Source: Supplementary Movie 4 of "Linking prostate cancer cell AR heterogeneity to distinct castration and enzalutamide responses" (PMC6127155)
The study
The authors compare genetically matched clones of the human prostate cancer line LNCaP that either express the androgen receptor (AR+) or have it knocked out (AR-KO), and ask how each behaves with androgen or with the AR-blocking drug enzalutamide.

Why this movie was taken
It belongs to single-cell tracking experiments in which cells were followed by time-lapse to score their individual fates. This one follows a single cell of the AR+ clone AR-30 in medium containing enzalutamide (2 µM in the methods). Tag-RFP was inserted at the cell's own AR gene, so red fluorescence reports AR expression. The single panel appears to overlay phase and fluorescence; the paper does not explain the overall background tint. JuLI Stage microscope, 20x objective, one image every 2 h; the printed clock runs from 0 to 136 h in the usable frames. Scale bar 250 µm.

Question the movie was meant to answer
What does a single AR+ cell do over several days in enzalutamide, and what is its fate?

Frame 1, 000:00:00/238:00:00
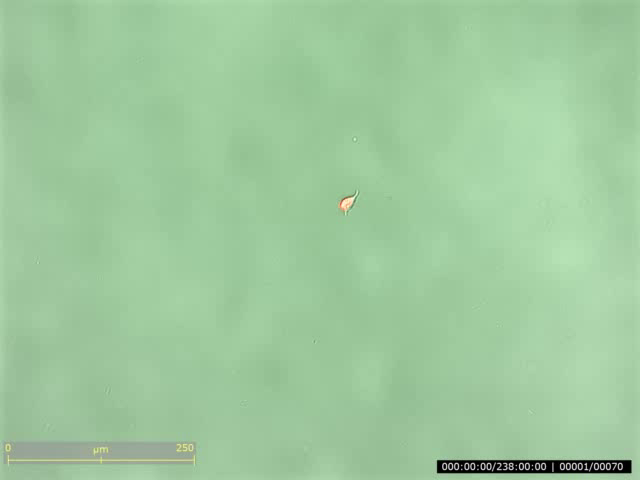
The system is a single LNCaP prostate cancer cell, clone AR-30, which still makes the androgen receptor. Normally, AR binds androgen, moves into the nucleus and switches on genes that support luminal differentiation, metabolism and, in LNCaP, proliferation. Enzalutamide competes for the ligand pocket and hinders nuclear entry and DNA binding, so a cell can keep making AR while losing much of its output. In other LNCaP work, this mostly slows cells in G1 rather than killing them outright, but individual cells vary. Following one cell asks which course it takes: division, prolonged arrest, death or escape from the drug.

At 0 h the cell is alive-looking and attached, with a compact body roughly 20 µm across that tapers into one longer process and a shorter one at the opposite side. That spindly, polarised shape is typical of sparse LNCaP cells and argues against mitosis, when the cell would round up. Tag-RFP signal fills the body, so the AR locus is being expressed; it does not tell us whether AR is active. The cell has no neighbours in view, so contact with other cells cannot be supporting it, and any nearby cells appearing later would probably be its descendants or migrants.

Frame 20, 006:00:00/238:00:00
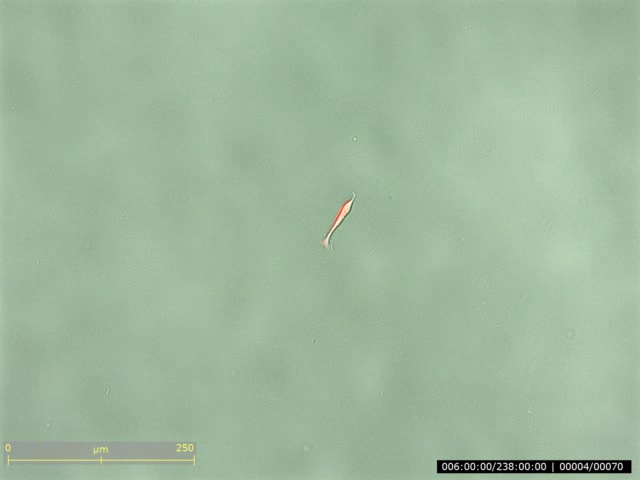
The cell is spreading along one axis and probing its substrate, so six hours in enzalutamide have not stopped its cytoskeleton or adhesion from working. The shorter process has become the main protrusion: it forks at its tip by 2 h, is still ragged at 4 h, and by 6 h ends in a small fan-shaped foot. The opposite tip has hardly moved, so the cell has stretched from about 35 to over 80 µm without its body travelling far. Actin polymerisation probably pushes the foot forward while microtubules support the shaft, and the anchored rear has not yet released.

This could be continued spreading after plating or the start of migration. LNCaP cells deprived of androgen can grow neurite-like processes, but usually over days, so a drug effect cannot be assumed. Tag-RFP persists in the body and shaft, showing the reporter protein is retained; the changing background tint prevents a reading of its level. The cell has neither rounded for mitosis nor blebbed as in apoptosis.

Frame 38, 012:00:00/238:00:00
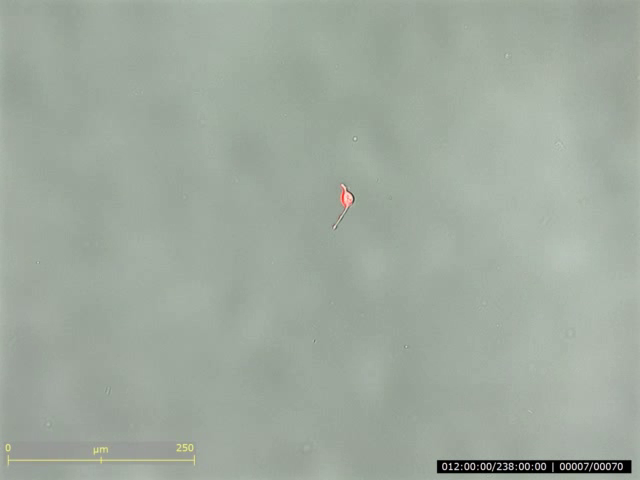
The cell is reversing its polarity instead of committing to migration: it pulls itself toward one end, then back toward the other. By 8 h the fan-shaped foot has collapsed and the body has slid some 20 µm toward it, drawing the opposite process into a thin tail. By 10 h the body has moved back, leaving a long, slender process on the former foot side. By 12 h that process has shortened, and the old anchored end has given way to a short protrusion at a new angle. The end I called the rear was therefore only a temporary anchor.

Probably, competing actin-rich ends take turns dominating while myosin contraction and adhesion turnover haul the body between them. Net displacement is small, so sustained migration now looks less likely.

The body has become rounder, but the retained processes argue against full mitotic rounding, and there is no blebbing. Tag-RFP remains in the body, so the cell still holds AR while its motility machinery works in enzalutamide.

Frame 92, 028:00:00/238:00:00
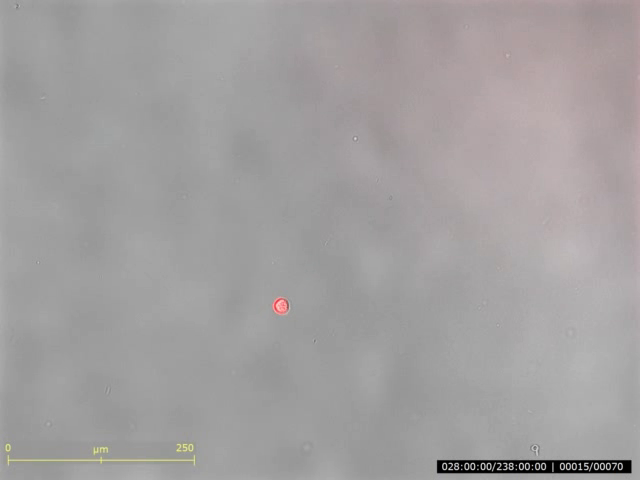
The cell first swings the wrong way, then migrates decisively in the opposite direction and rounds up. From 12 to 16 h the body travels about 50 µm away from its old foot and gathers into a near-round body, still tied to that foot by a bent thread about 70 µm long that ends in a bulb. By 18 h it has been drawn back about 55 µm along that thread and is bipolar again. Probably, the foot's adhesion held while the opposite contacts let go, so tension in the thread reeled the body in. The foot side then wins: by 24 h the body has moved roughly 170 µm that way in six hours, so sustained migration does happen. Its new trailing process is a long thread at 22 h, still ending in a small bulb at 24 h; the thread and bulb are gone by 26 h, retracted or shed.

At 28 h the cell is a smooth sphere about 23 µm across, without processes. The best guess is mitotic rounding, in which adhesions are dismantled and a stiffened cortex makes room for the spindle. Division itself is not visible, and since the cell also rounded briefly at 16 h, simple loss of adhesion is a real alternative. Early death remains possible, though there is no blebbing or shrinkage and Tag-RFP is retained. Two daughters would settle whether the cell is cycling despite enzalutamide.

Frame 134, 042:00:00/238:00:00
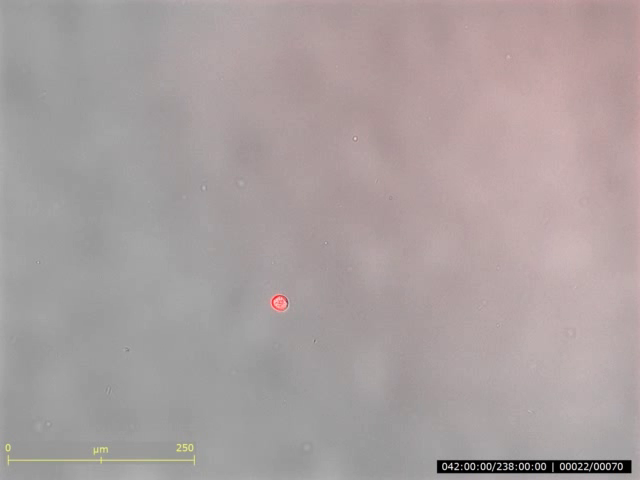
The cell has stopped migrating and stays rounded for 14 h without producing daughters, so my best guess of ordinary mitotic rounding now looks unlikely. Mitosis in cultured human cells usually takes an hour or two. Here one cell, still about 23 µm across, stays within a few micrometres of its 28 h position and grows no new process. It varies only between round and slightly oval, so its cortex may still be deforming, or the loosely held cell may simply be turning.

Probably, it has lost the adhesions needed to spread and sits as a weakly attached interphase cell, perhaps arrested or stressed. A prolonged mitotic block is possible, but no chromosome marker can test it. Death without fragmentation is also possible: retained Tag-RFP and a smooth outline argue against rupture or blebbing, yet do not prove viability. Enzalutamide could contribute, but one cell without an untreated comparison cannot show that. Respreading, division or breakdown would separate these options.

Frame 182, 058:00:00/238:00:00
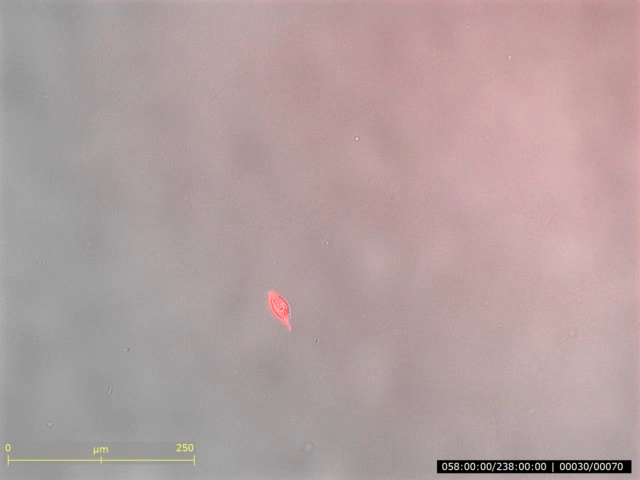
The cell has rebuilt its adhesions and spread again, which rules out the death I left open at 42 h, but its hold is unstable. It stays round through 46 h, so the rounded state lasted at least 18 h. By 50 h it has put out a process at each of two opposite ends, and by 54 h it is a spindle about 70 µm long. At 56 h it has collapsed into a compact oval about 40 µm long, its centre shifted nearly 20 µm toward one end; by 58 h it is stretched again to about 60 µm, back in its former place and with one long tapering tip. Probably, integrin contacts re-formed and actin-driven protrusion pulled the cortex out along one axis, then one end lost its grip, the body recoiled toward the other, and the free end re-attached. Spreading and retraction therefore trade places within 2 h.

Only one cell emerges, so the rounding did not end in a visible division. Reversible detachment in interphase fits best, but slippage out of a prolonged mitotic block without cytokinesis would look similar, and nuclear number or DNA content cannot be read here. Tag-RFP extends into both processes, so AR reporter protein persists through this recovery in enzalutamide.

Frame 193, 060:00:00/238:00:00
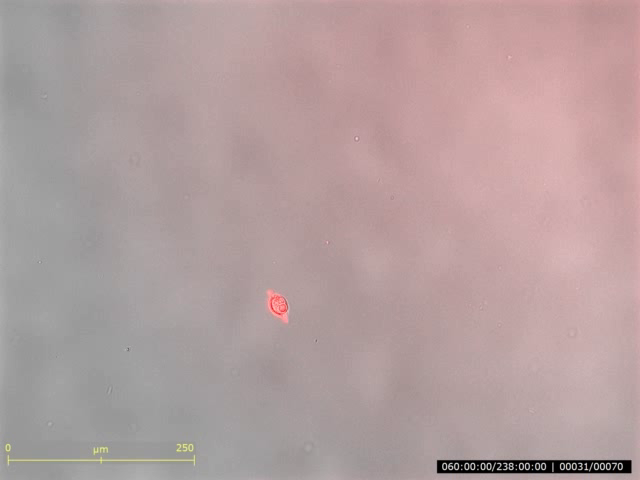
The cell is pulling in part of its newly spread body while keeping both ends attached. Over 2 h it shortens from about 60 to 50 µm, mostly because one tip draws back roughly 10 µm while the opposite tip holds its place. The middle gathers into a rounder body, nearly 30 µm across, between two short stubs. Probably, cortical actomyosin tension is outcompeting protrusion, while the adhesions at the tips resist it.

This could be another turn of the spread-and-retract cycle seen earlier, or the start of rounding for mitosis. Dark lines now cross the rounded body, but they could be nuclear borders, surface folds or vacuoles. Without a DNA or membrane marker they cannot be called a cleavage furrow, and there is still only one body. Blebbing and fragmentation are absent and Tag-RFP still fills the body and stubs, so nothing yet points to death. Whether the body re-extends, divides or stays round will tell these apart.

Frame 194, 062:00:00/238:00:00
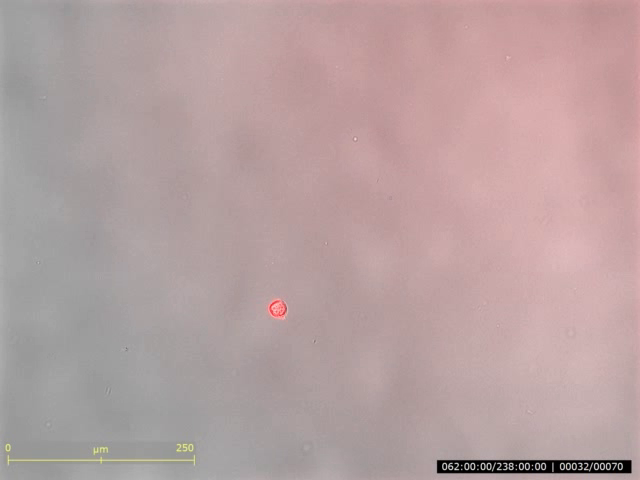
The cell has finished the contraction and rounded up a second time, so cortical tension has won over its adhesions. Within 2 h both end stubs have been drawn in, leaving a nearly round body about 26 µm across with only a small nub on the side where the lower stub had been. The body has barely moved, so the ends came in toward it, and re-extension has not happened.

The dark lines seen at 60 h have given way to a mottled centre inside a darker rim. That change makes a cleavage furrow less likely, and there is still only one cell. The mottling could be vesicles, vacuoles or surface texture.

Mitotic entry remains possible, but the earlier rounding lasted at least 18 h without a visible division, so another spell of weak adhesion is just as plausible. Tag-RFP still fills the cell, with no clear fragmentation. Two daughters within the next few hours would favour mitosis.

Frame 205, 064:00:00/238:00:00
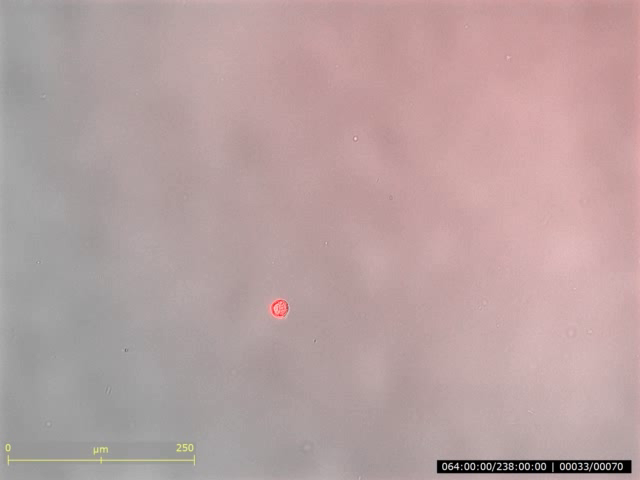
The cell stays rounded and undivided, so it is holding its cortex under tension without rebuilding adhesions. It is still a single body about 25 µm across. The small nub seen at 62 h is no longer distinct, which suggests that the last remnant of the retracted process has been absorbed into the cortex. The body has shifted only about 3 µm, probably by rocking on a few weak contacts and not by crawling, since it has no protrusion.

Two hours is not long enough to reject mitosis: rounding finished between 60 and 62 h, and LNCaP mitosis could still be under way, especially if delayed. The interior remains coarsely textured, but neither a metaphase plate nor a furrow can be made out. Tag-RFP is retained and the outline is intact, so there is no sign of rupture or blebbing. The earlier long rounding was reversible, so this state alone does not predict death.

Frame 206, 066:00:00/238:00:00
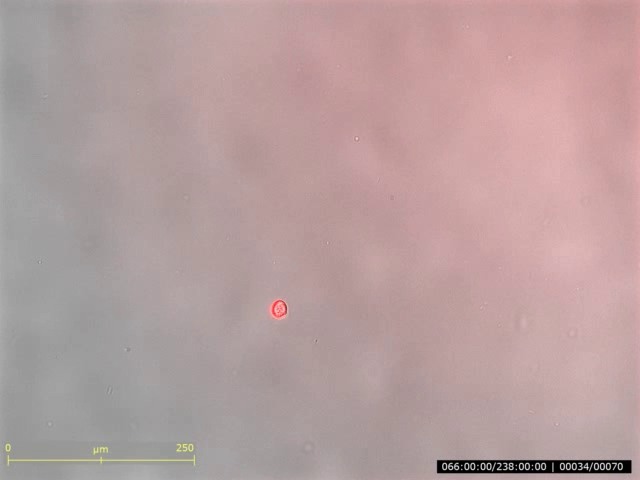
The cell remains rounded and undivided, now at least 4 h after it finished drawing in its processes, so a normal-length mitosis is becoming less likely, though a delayed one is still possible. It is still one body about 25 µm across, perhaps slightly more oval than at 64 h. A dividing cell lengthens in anaphase, but this change is slight, no furrow pinches the outline, and the earlier rounded spell showed similar shifts between round and oval. The cell has moved only a few micrometres and has no protrusion, so it is probably rocking on weak contacts.

The granular centre persists inside a smoother, darker rim. This could be organelles or vacuoles gathered in the middle of a rounded cell, but its identity cannot be read without a marker. Tag-RFP is retained and the edge is unbroken, without blebs, so nothing shows that the cell is dying.

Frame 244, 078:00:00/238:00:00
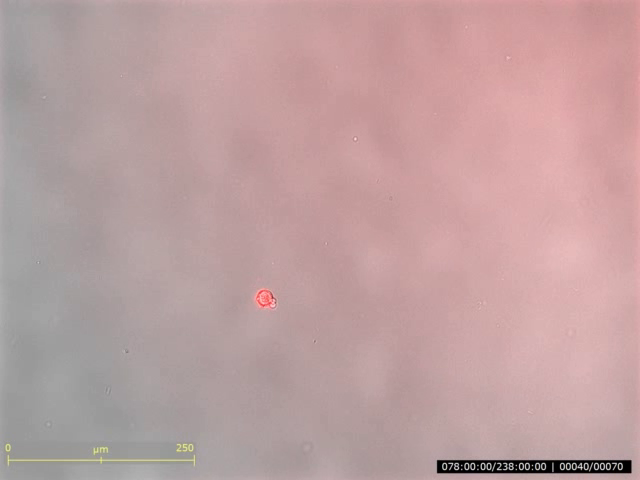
The cell leaves its second rounded state without dividing, then begins to bleb, the first sign in this movie that it may be dying. It stays smooth until 68 h. By 70 h it has shifted about 25 µm and become an oval with a lumpy protrusion at one end and a thin one at the other, so it briefly regains some adhesion or traction. This respreading fails: at 72 h the body is compact and coarse, and at 74 and 76 h rounded lobes bulge around its edge. By 78 h the body is rounder again, about 25 µm across, with a few small vesicle-like blebs clustered on one side.

Probably, actomyosin contraction is squeezing cytoplasm out where membrane has separated from the cortex. In apoptosis, caspase-cleaved ROCK1 can drive this, but stress or poor adhesion can cause reversible blebbing. The smoother outline and retained Tag-RFP leave recovery possible. The lobes are too many and too small to be two daughters, and enzalutamide's role remains unproven.

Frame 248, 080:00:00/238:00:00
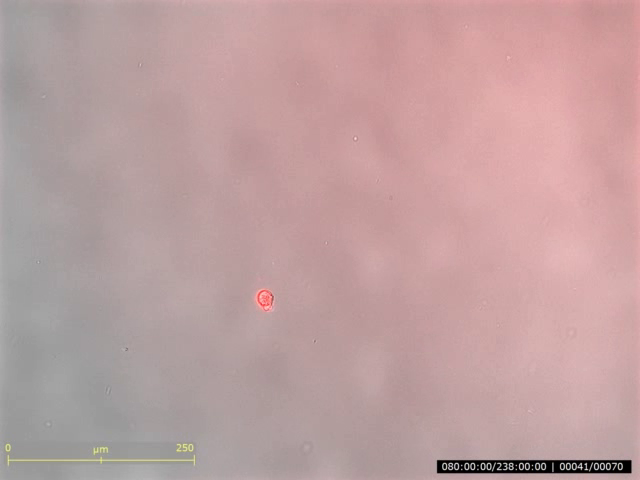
The cell is still remodelling its surface, but it has not broken apart, so the blebbing has not yet become clear apoptotic fragmentation. The cluster of small blebs seen at 78 h is no longer distinct; instead, one short, tapering lobe projects from a neighbouring part of the edge, making the cell about 30 µm long. Blebs may have been pulled back as actin and myosin reassembled beneath their membrane, or they may have merged, been shed, or been carried round as the cell turned. With 2 h between images, these cannot be separated.

The main body remains about 23–25 µm across, without obvious shrinkage, and has barely moved. Tag-RFP is retained there, which argues against gross membrane rupture. The lobe could be another bleb or a weak attempt to respread; it is much too small to be a daughter cell. Recovery and slow death both remain possible.

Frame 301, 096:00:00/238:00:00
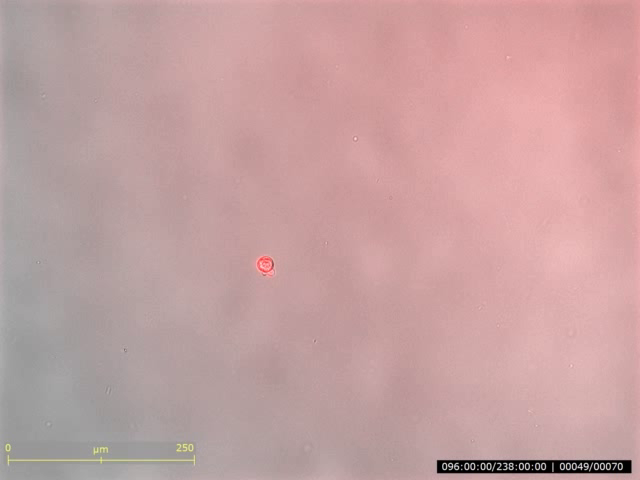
The cell is still reshaping its surface about 22 h after lobes first appeared, yet it has not fragmented, so rapid, ordinary apoptosis now looks less likely. At 82 h it bulges irregularly at opposite ends. By 86 h the body is rounder, with one small, pale lobe that sits on a short neck by 88 and 90 h. Probably, contractile cortex pushes cytoplasm through a local weak point, and the neck constricts its base. The lobe's angle changes, so it may swivel, the cell may turn, or new lobes may replace old ones.

The body holds its place through 92 h, then jumps about 36 µm by 94 h while nearby fixed specks stay put, with the lobe trailing. That could be bleb-driven or amoeboid crawling with a contractile rear, but a single move within 2 h could equally be a loosely attached cell breaking free, drifting and settling again. At 96 h it is again round, about 23 µm across, with small lobes on the trailing side. Tag-RFP is retained, showing no gross rupture, though survival is unproven; the lobes remain far too small to be a daughter.

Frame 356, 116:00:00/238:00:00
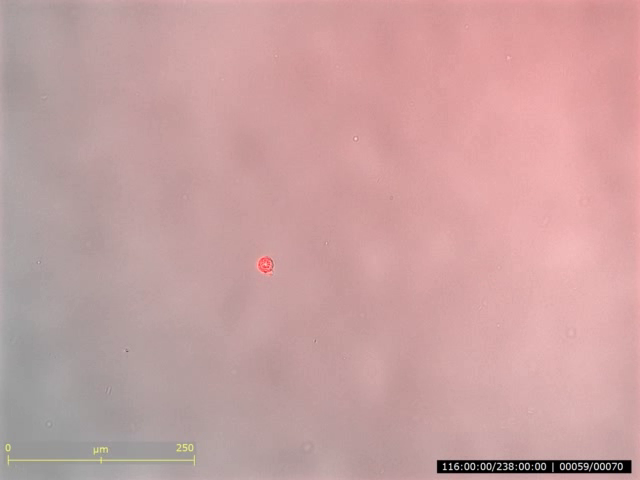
The cell has become almost inert: for 20 h it stays rounded in the same place, without crawling, respreading or dividing. The body remains about 22–23 µm across. The small lobes persist on the same side through 112 h and have dwindled to a small remnant by 116 h. Because they keep their orientation, they are probably no longer being renewed by the vigorous cortical contraction of the previous day, and the body is not turning freely. They may have been resorbed, shed or slowly collapsed.

This stillness makes slow death more likely than before, with actomyosin activity failing as energy runs down. It does not prove it, because the first rounded spell lasted at least 18 h and ended in respreading, though without such lobes. The interior looks coarser by 110–116 h, which could reflect vacuoles or condensation, or a small focus shift. Retained Tag-RFP argues against gross rupture, but protein can linger in a dying cell. Normal mitosis is now very unlikely.

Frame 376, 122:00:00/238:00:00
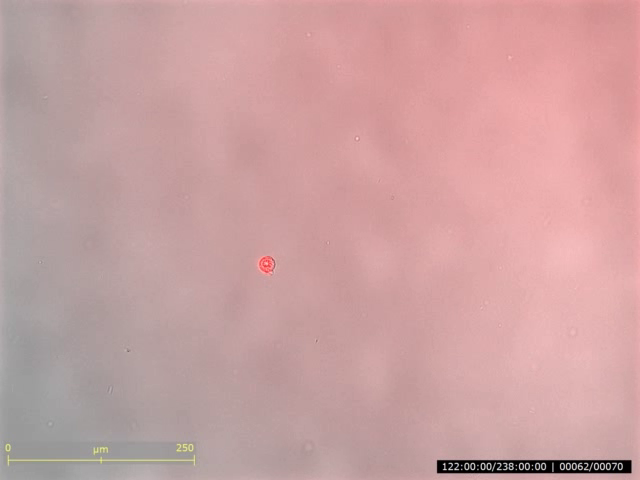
The cell stays inert for another 6 h, neither respreading, dividing nor breaking apart. It is still a sphere about 22–23 µm across, and its apparent displacement is no larger than that of nearby fixed specks, so it is not crawling. The small surface remnant keeps its place on the same side, which suggests that the cortex is no longer making and retracting blebs at a visible rate and that the cell is not rolling.

This quiet spell has now lasted about 26 h, whereas the first rounded spell ended in respreading within 26 h at most. Recovery therefore looks less likely, and slow death or deep quiescence more so. The centre now shows a bright spot inside a darker ring, which could be a vacuole, condensed material or a slight change of focus. Tag-RFP is still retained, so gross rupture has not occurred, but without a viability marker the cell cannot be called dead.

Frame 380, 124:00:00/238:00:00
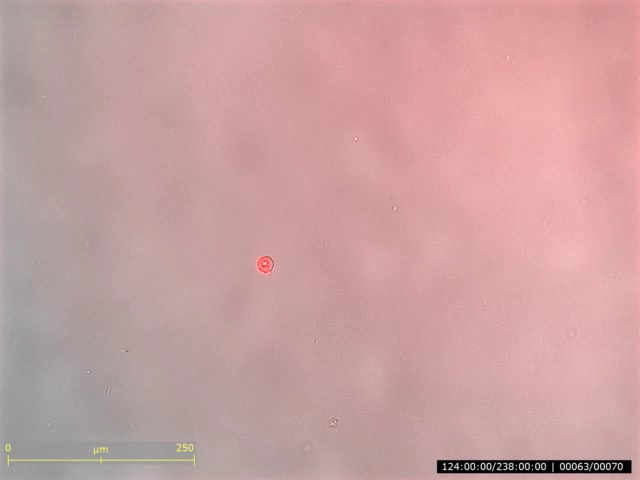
The cell does not visibly change over these 2 h, so its arrest in shape and movement continues. It is still a single sphere about 22–23 µm across, its slight displacement matches that of nearby fixed specks, and the small surface remnant stays on the same side. The quiet spell now totals about 28 h, longer than the first rounded spell can have lasted before respreading, which weakens the case for recovery a little further.

The bright centre within a darker ring persists, so a passing focus change is a less likely explanation, though a vacuole and condensed material remain indistinguishable. Tag-RFP is still held inside an unbroken outline. A few particles have newly settled far from the cell, but they show no obvious Tag-RFP and the cell has not lost visible volume, so they are probably debris from the medium and not its fragments.

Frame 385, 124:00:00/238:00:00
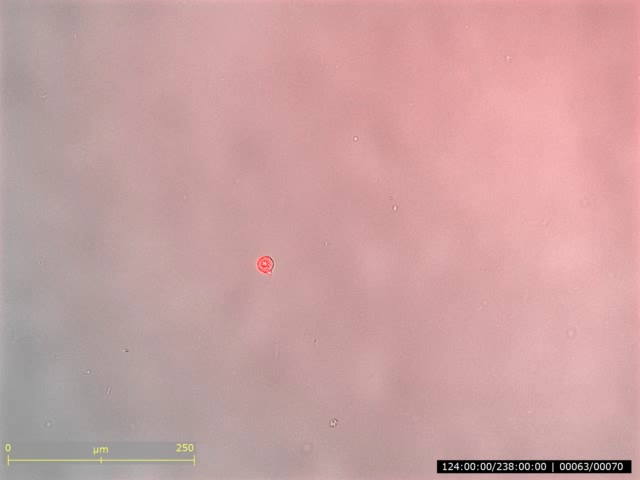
The cell shows no change here, and none should be expected: the clock still reads 124 h, so this is the same time point shown again and no biological time has passed. The cell is the same single sphere, about 22–23 µm across, with its small surface remnant, a bright centre inside a darker ring, and retained Tag-RFP.

This repeat therefore adds nothing to the case for slow death over deep quiescence, and the quiet spell remains about 28 h. Only a later time point can show whether the cell respreads, loses its Tag-RFP through membrane rupture, breaks apart or simply stays inert.

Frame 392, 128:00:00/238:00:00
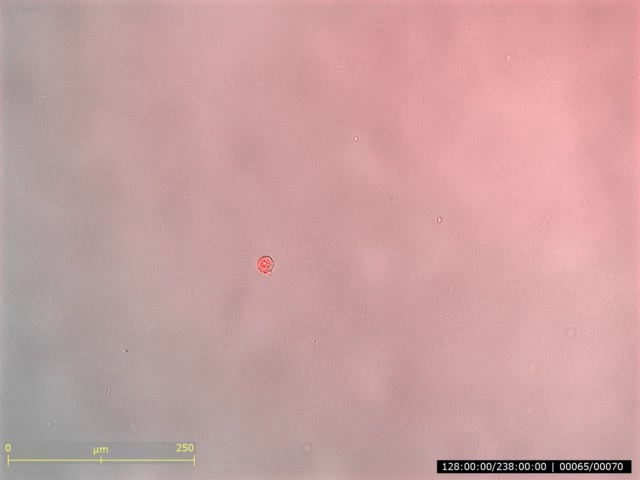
The cell loses a large part of its Tag-RFP in one 2 h step, the first direct sign that its membrane has probably become permeable, so death is now much likelier than deep quiescence. After holding steady to 124 h, the Tag-RFP signal above background falls by about a quarter at 126 h and about a third by 128 h. It was partly saturated before, so the true loss is probably larger. The background level and the sharpness of nearby fixed specks do not change, so neither lamp nor focus explains it. In other cancer cells, a soluble reporter escapes this suddenly when the membrane fails in primary or secondary necrosis (PMC5253725). A rounded bystander in the study's AR-KO movie likewise loses about 60% of its GFP signal in 2 h and turns granular, while spread cells nearby stay bright.

In the same step the thick, smooth rim gives way to a thin dark outline around a granular interior, as if cytoplasm had leaked out and left organelles and condensed material behind. The cell remains one sphere about 22–23 µm across, still in place with its small remnant, so it has leaked without bursting or fragmenting. The remaining Tag-RFP may be bound protein or incomplete leakage. Without a viability dye, rapid breakdown or quenching of the reporter cannot be excluded.

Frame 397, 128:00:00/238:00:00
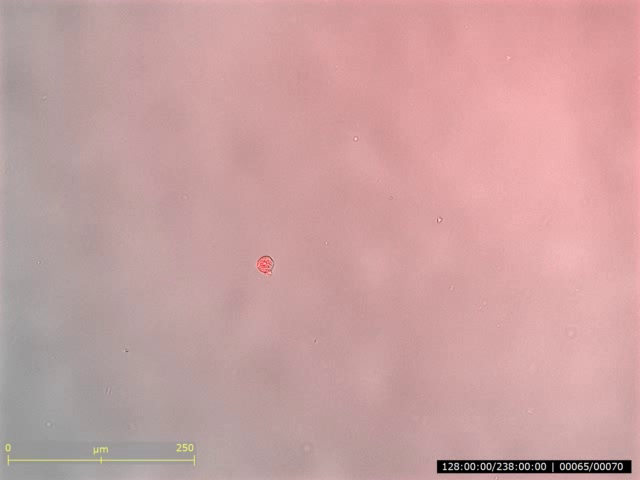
The cell shows no change because no biological time has passed: the clock still reads 128 h, so this is the same time point shown again. It remains one sphere about 22–23 µm across, with its small surface remnant on the same side, a thin dark outline, a granular interior and the weakened Tag-RFP signal that followed the drop at 126 h.

The repeat adds nothing to the case that the membrane has become permeable. Later time points are needed: a recovery of Tag-RFP or respreading would argue against death, whereas a signal that stays low in a motionless, granular body would fit a cell that has already died.

